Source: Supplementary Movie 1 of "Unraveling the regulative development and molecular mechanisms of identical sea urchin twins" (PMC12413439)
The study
The authors separate the two blastomeres of 2-cell stage sea urchin embryos (Hemicentrotus pulcherrimus), follow how each half develops, and test which cell-level forces and signals are involved in its shape and body axes.

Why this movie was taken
It is part of the work on the cytoskeleton during early development of halved embryos. It shows a single halved embryo, with no inhibitor or knockdown mentioned, filmed live by light-sheet microscopy. Lifeact-mCherry (red) labels actin filaments and histone 2B-Venus (green) labels nuclei; both were supplied by injected mRNA. The nuclei also serve as a guide to cell orientation, because in normal sea urchin blastulae they lie towards the apical side of the cells. There is one panel. No clock or scale bar is visible in the frames supplied, and the frame interval is not stated. The file has 1024 frames, of which about 101 are distinct, so many are repeats.

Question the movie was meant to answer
How does the overall shape of a halved embryo behave over time, and where is actin found in relation to the nuclei?

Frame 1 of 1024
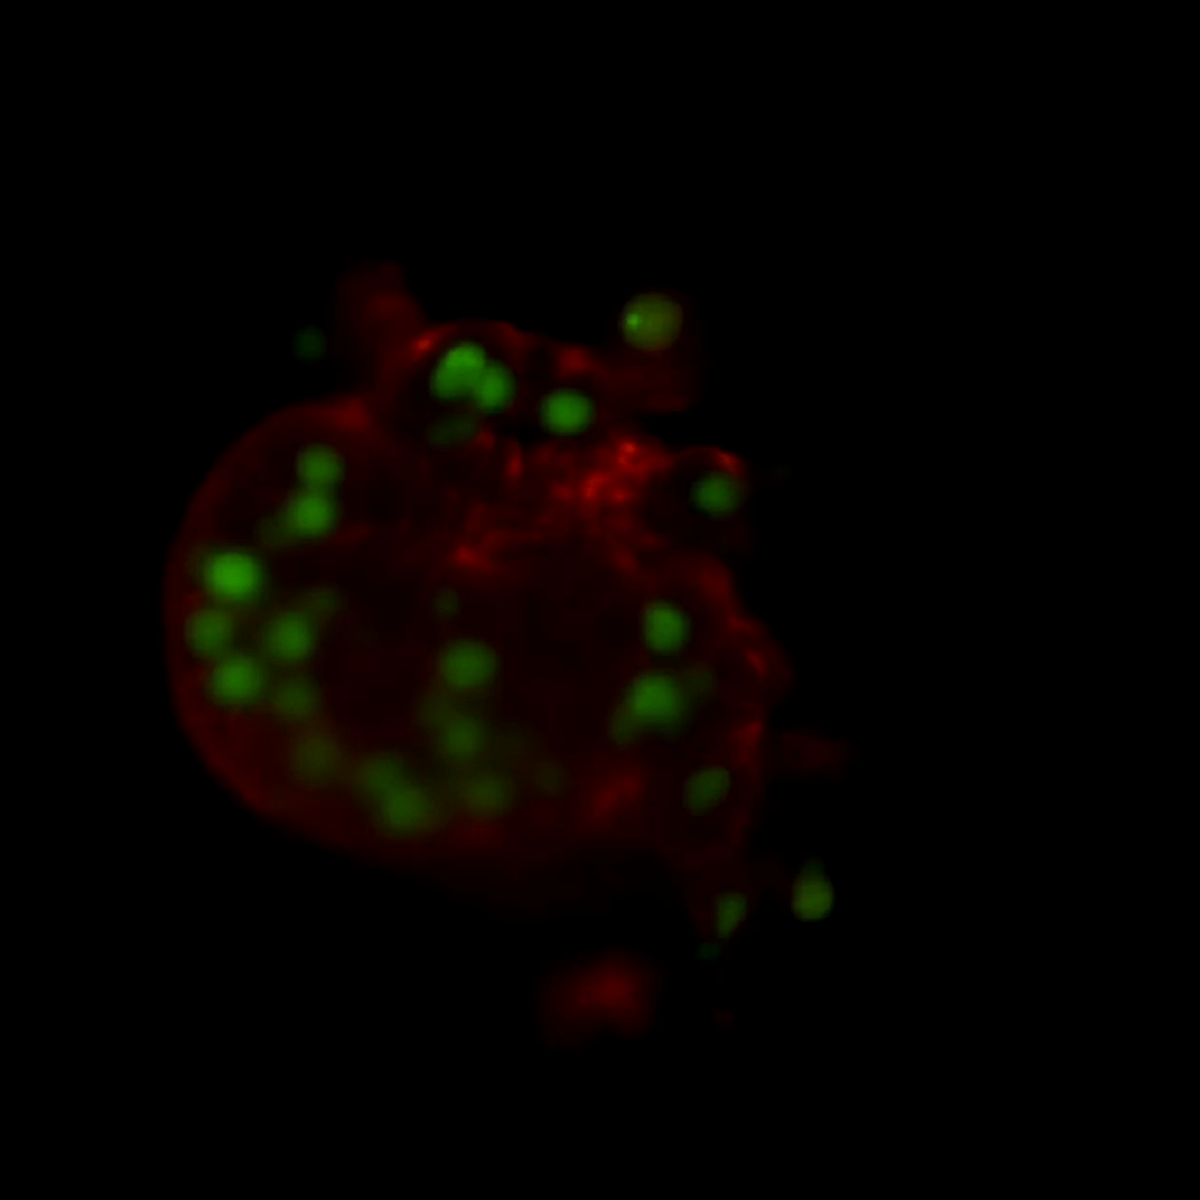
This is a half embryo regrowing from one of the first two blastomeres, now a multicellular cleavage or early blastula stage. In a normal sea urchin embryo, dividing cells adhere into a one-layered hollow epithelium, with apical surfaces facing outward and basal surfaces facing the cavity. Cortical actin, working with myosin, sets each cell's tension, while junctions transmit it across the sheet. A half embryo lacks its partner's cells, so it must bring its free edges together to make a closed, smaller blastula. The movie asks how its shape achieves this, with Lifeact marking F-actin and histone 2B nuclei that hint at apical-basal orientation.

Here the embryo is lopsided. One flank is a smooth, continuous curve with faint Lifeact along its border and many nuclei lying near it, as expected of an organised epithelium. The opposite flank is uneven, with bulging, loosely packed cells, and the strongest actin forms a patchy mesh between and beneath their nuclei. That mesh could be contractile cortex at an unclosed edge or on basal surfaces, though overlapping cell contacts could look similar. Most nuclei are compact and rounded, suggesting interphase. A few labelled bodies lie outside, probably detached cells or fragments. Whether the embryo is closing cannot be judged yet.

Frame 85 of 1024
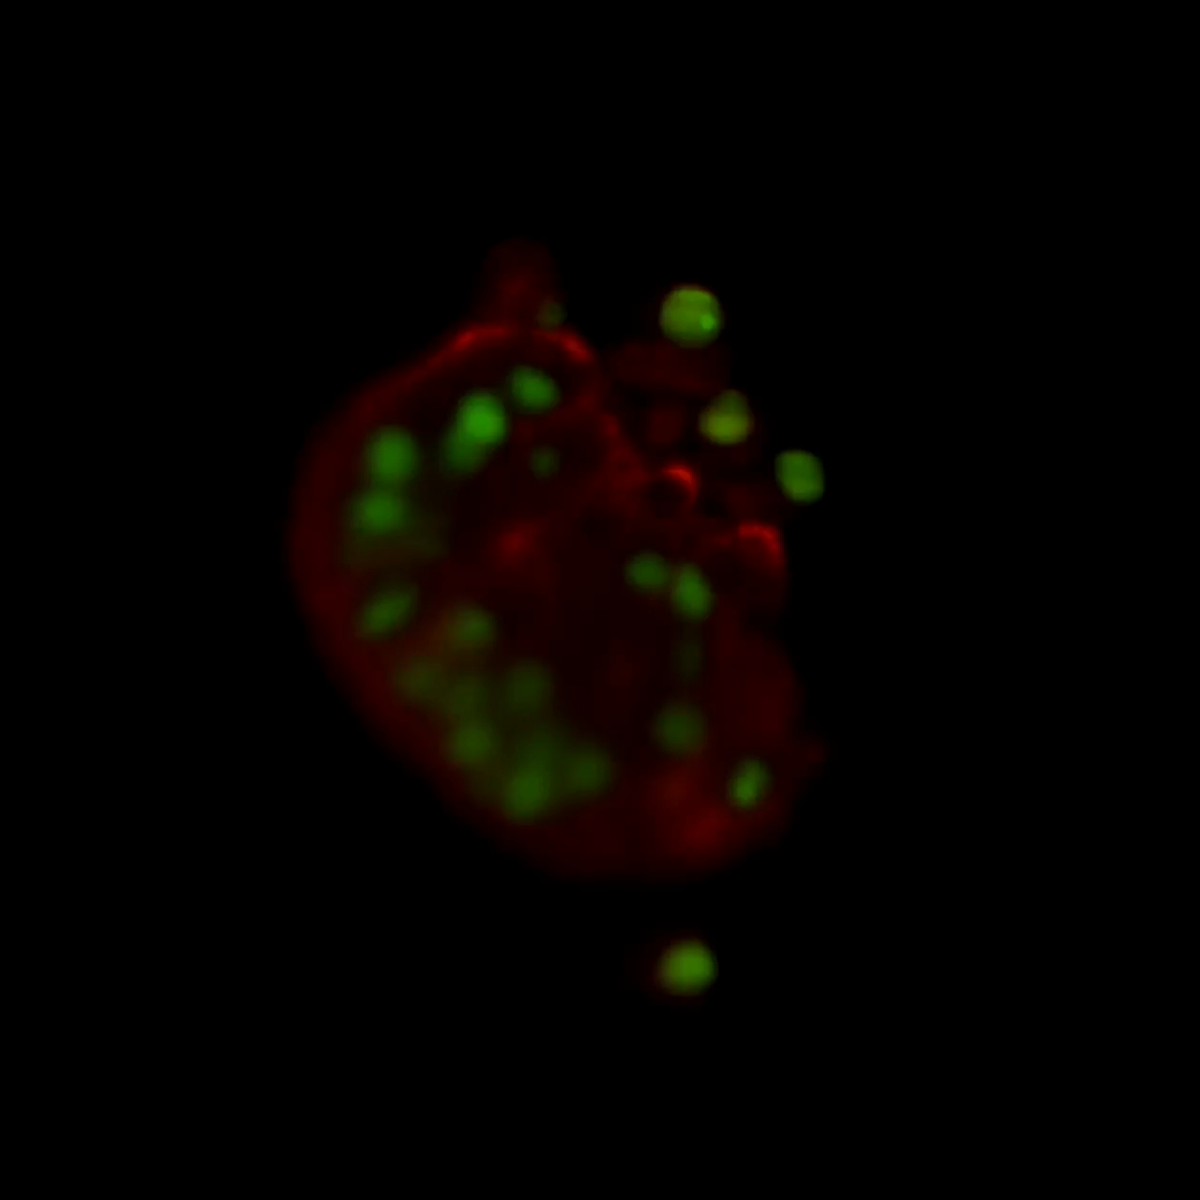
The half embryo begins to draw its loose cells toward a more continuous sheet, but the joining comes and goes. Around frame 49 the cells that bulged beyond the notch run into the smooth flank as one curve; around frame 61 several nucleated cells stand off again; by frame 85 the margin is joined once more, with nuclei in a row beneath it. The section is blank from about 71 to 82, so the last step is unseen. Growing adhesion and cortical tension could pull the outline in, but the embryo also turned and drifted, and a shifting depth would make the same cells appear joined or loose.

F-actin rearranges just as unsteadily. The patchy mesh on the uneven side thins into a line, returns as bright patches near frame 61, then is largely missing at 85, where Lifeact forms bright arcs on outer surfaces, over the row of nuclei and around small rounded bodies. Actin outside nuclei suggests apical cortex in the joined cells; whether the mesh has really gone, or only left the section, is open. Several labelled bodies remain outside, probably cells that failed to integrate.

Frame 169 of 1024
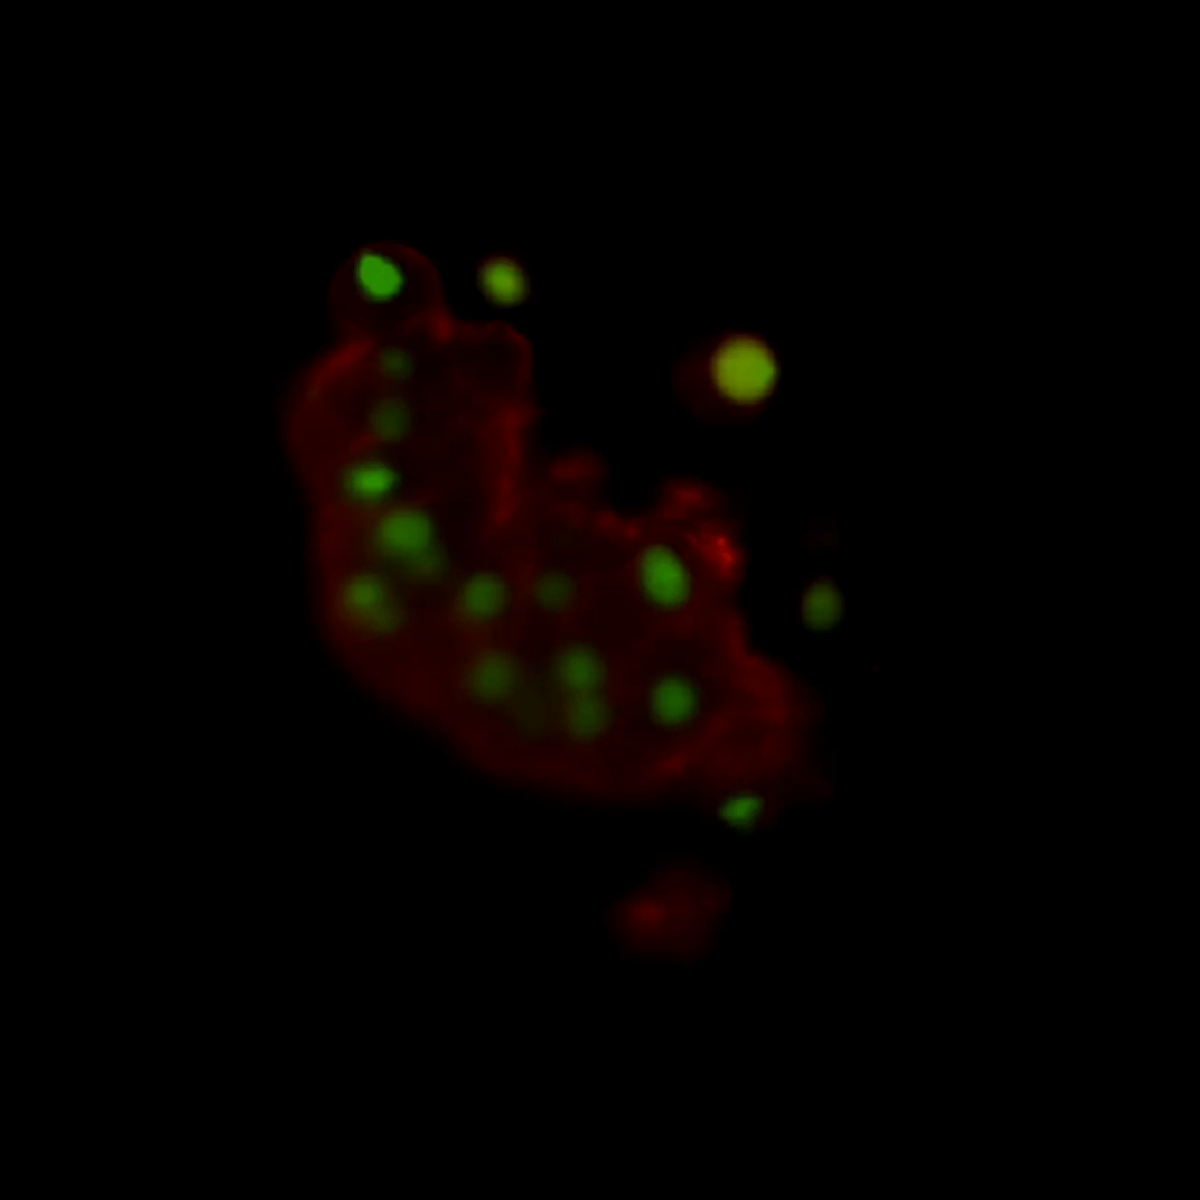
The half embryo now reads as a bent sheet, cupped around its ragged side, rather than a closing ball. That side first firmed up, with an almost continuous Lifeact-lined edge over a row of nuclei, but then broke into bulging cells, and a deep notch now separates two arms. The earlier joining was therefore temporary, or seen at another depth, since rotation changes which cells are in view.

In the upper arm, nuclei lie toward the convex flank while the stronger F-actin line runs along the concave face. If nuclei mark the apical side, this actin is basal, so my earlier doubt about a lasting contractile inner edge was premature. Basal contraction could curl the sheet inward, though the movie does not measure tension, and near the other arm actin also caps rounded cells. At the upper tip a cell has rounded out with a bright, irregular nucleus, possibly entering mitosis or loosening from the sheet.

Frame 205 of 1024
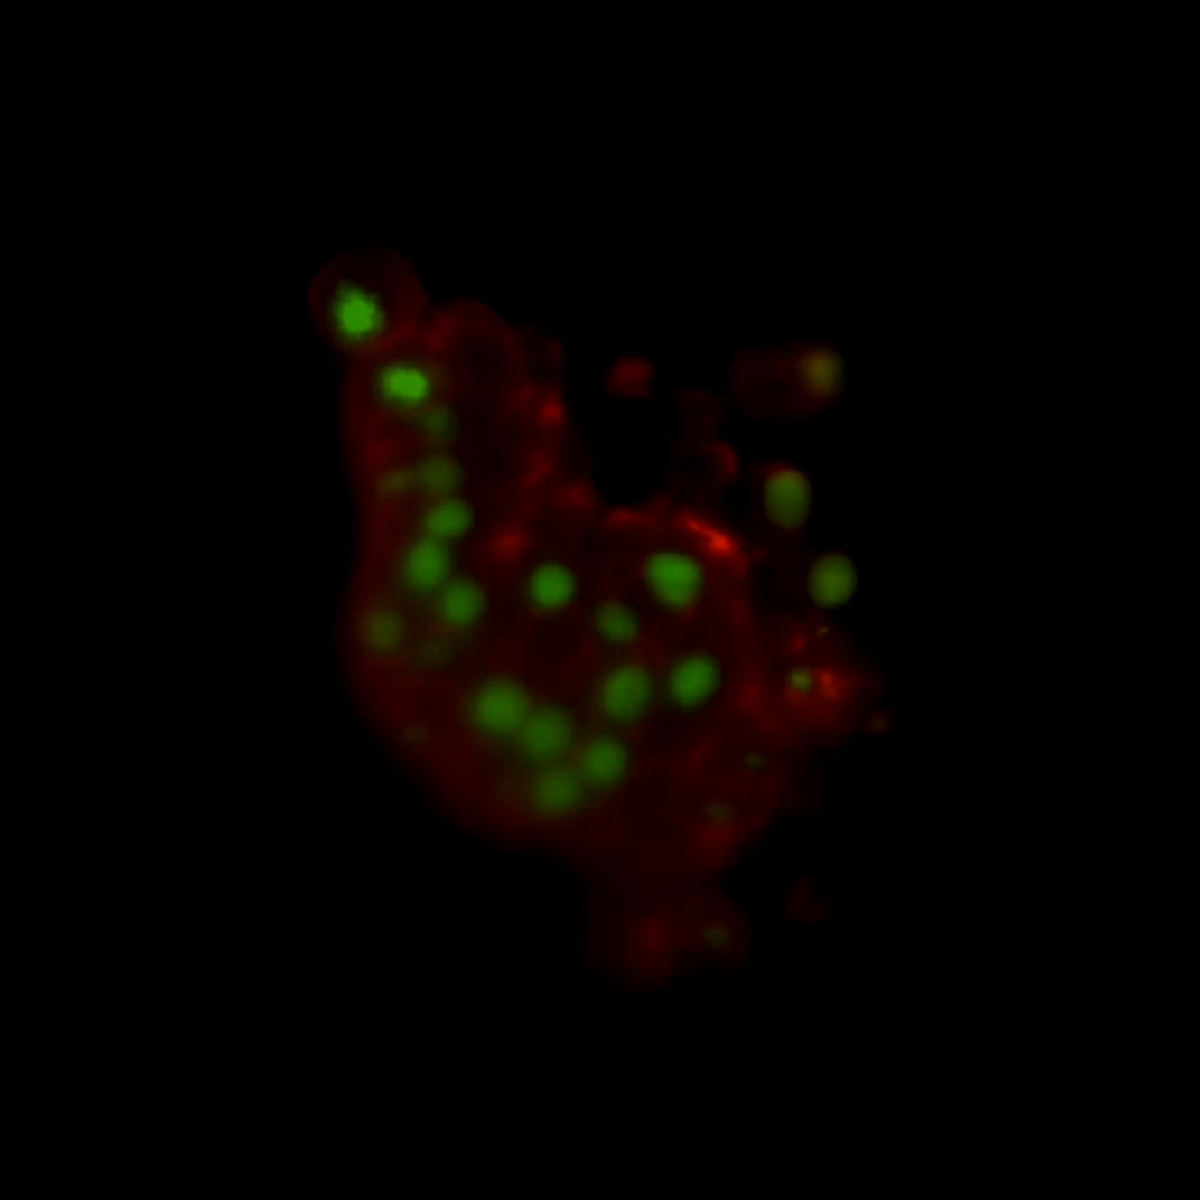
The half embryo keeps its cupped form without closing, while actin along its inner face stays enriched but shifts. Lifeact first strengthened into a nearly continuous line from the upper arm across the notch to the opposite shoulder. It then broke into patches on the upper arm, leaving the shoulder brightest. The upper arm's nuclei still lie well away from this face, toward the convex flank, which supports basal actin there. At the shoulder a nucleus sits close beneath the actin, so polarity is unclear. A basal actomyosin network could pull the arms together, but they have not met.

Below, a separate nucleated body now touches the embryo, perhaps re-adhering. The rounded tip cell remains, its chromatin bright and irregular, with no division seen. A bar-shaped nucleus in the upper arm may have been a metaphase plate, or simply flattened. On the ragged side, tiny histone-labelled bits among actin specks suggest a fragmenting cell. More nuclei are visible, but changing depth prevents counting divisions.

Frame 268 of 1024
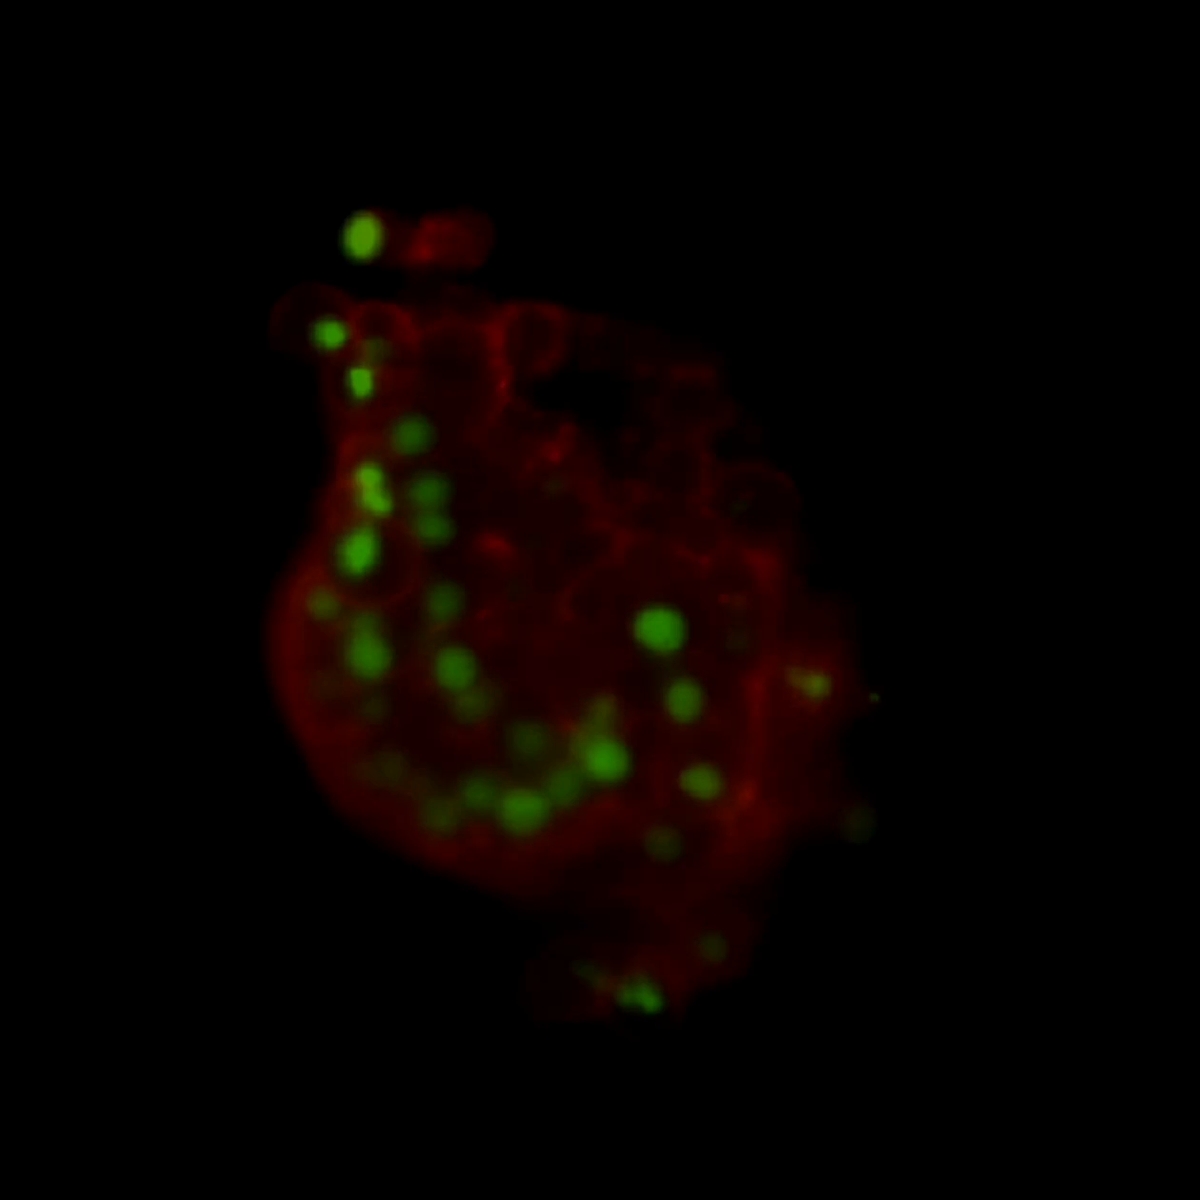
The half embryo is filling out around its notch, and its nuclei now trace a cup. The two arms have not fused; instead rounded cells with thin Lifeact outlines and few visible nuclei partly bridge the mouth, leaving a gap. They may be swinging in from the ragged side, or rotation may have brought them into view.

Nuclei gather along the convex flank and base, leaving a wide nucleus-poor zone toward the concavity. This fits outward-facing apical sides, with cell bodies extending basally. The inner actin line broke into spots and then faint cell outlines, so the strong contractile band I proposed is not stable, though weaker tension could still draw the arms together. On the ragged flank, actin runs outside the nuclei, so enrichment is not uniformly basal.

At the base, a round cell that now adheres to the embryo carries an unusually large nucleus, which becomes broad and angular near frame 257 and is seen as small, separate pieces by 268. It may be condensing for mitosis or fragmenting, or the section may have moved to its edge. In the upper arm, the bar-shaped chromatin persisted, then turned and became compact; closely paired nuclei nearby could be sisters or overlapping cells, but no clear anaphase was seen.

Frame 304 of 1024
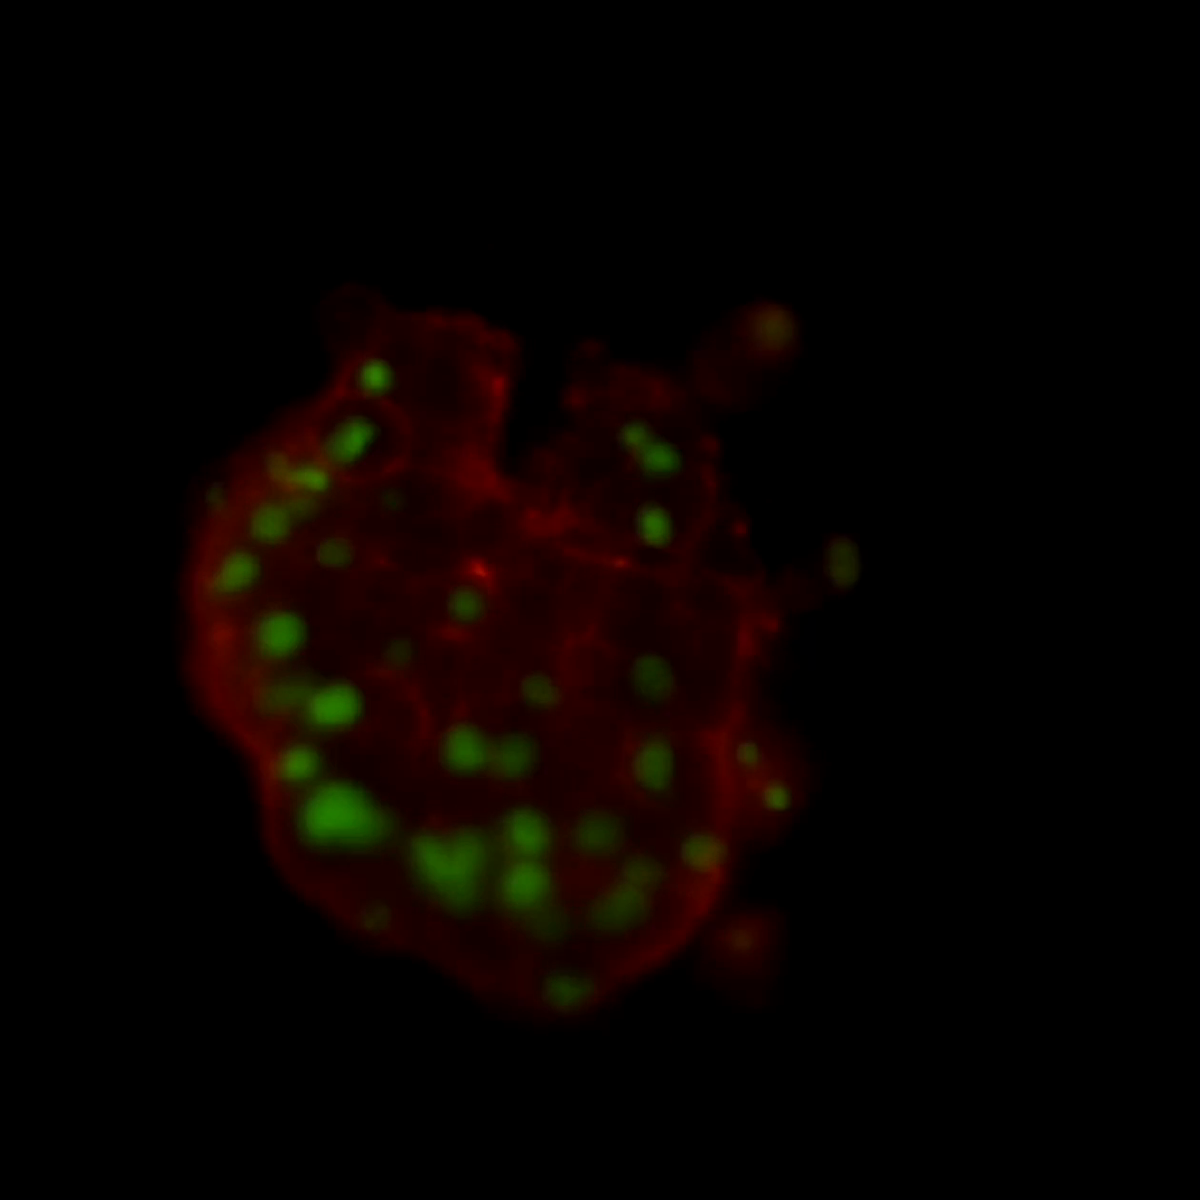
The half embryo is becoming rounder below while its mouth narrows to a slot between two blunt arms, still unsealed. The thin-outlined cells that partly bridged the mouth gave way first, so that bridge was not a stable closure. The far arm is now a lump of cells with visible nuclei, set apart from the main body by a thin Lifeact line.

F-actin strengthens again down the near arm's inner face and around the notch base. With that arm's nuclei hugging its convex edge, this again fits basal enrichment, and contraction there could draw the arms together. But on the lower ragged flank, Lifeact gathers into a smooth arc outside the nuclei, probably apical cortex smoothing the outline. The protrusion at the base gives way to a rounded contour, perhaps by incorporation, and its several small chromatin pieces give way to a single nucleus, so depth or several overlapping cells may explain them better than breakdown. A larger change of view in the last step may exaggerate this and the new dent in the smooth flank.

The large chromatin patches near the base are probably overlapping nuclei; no division is resolved.

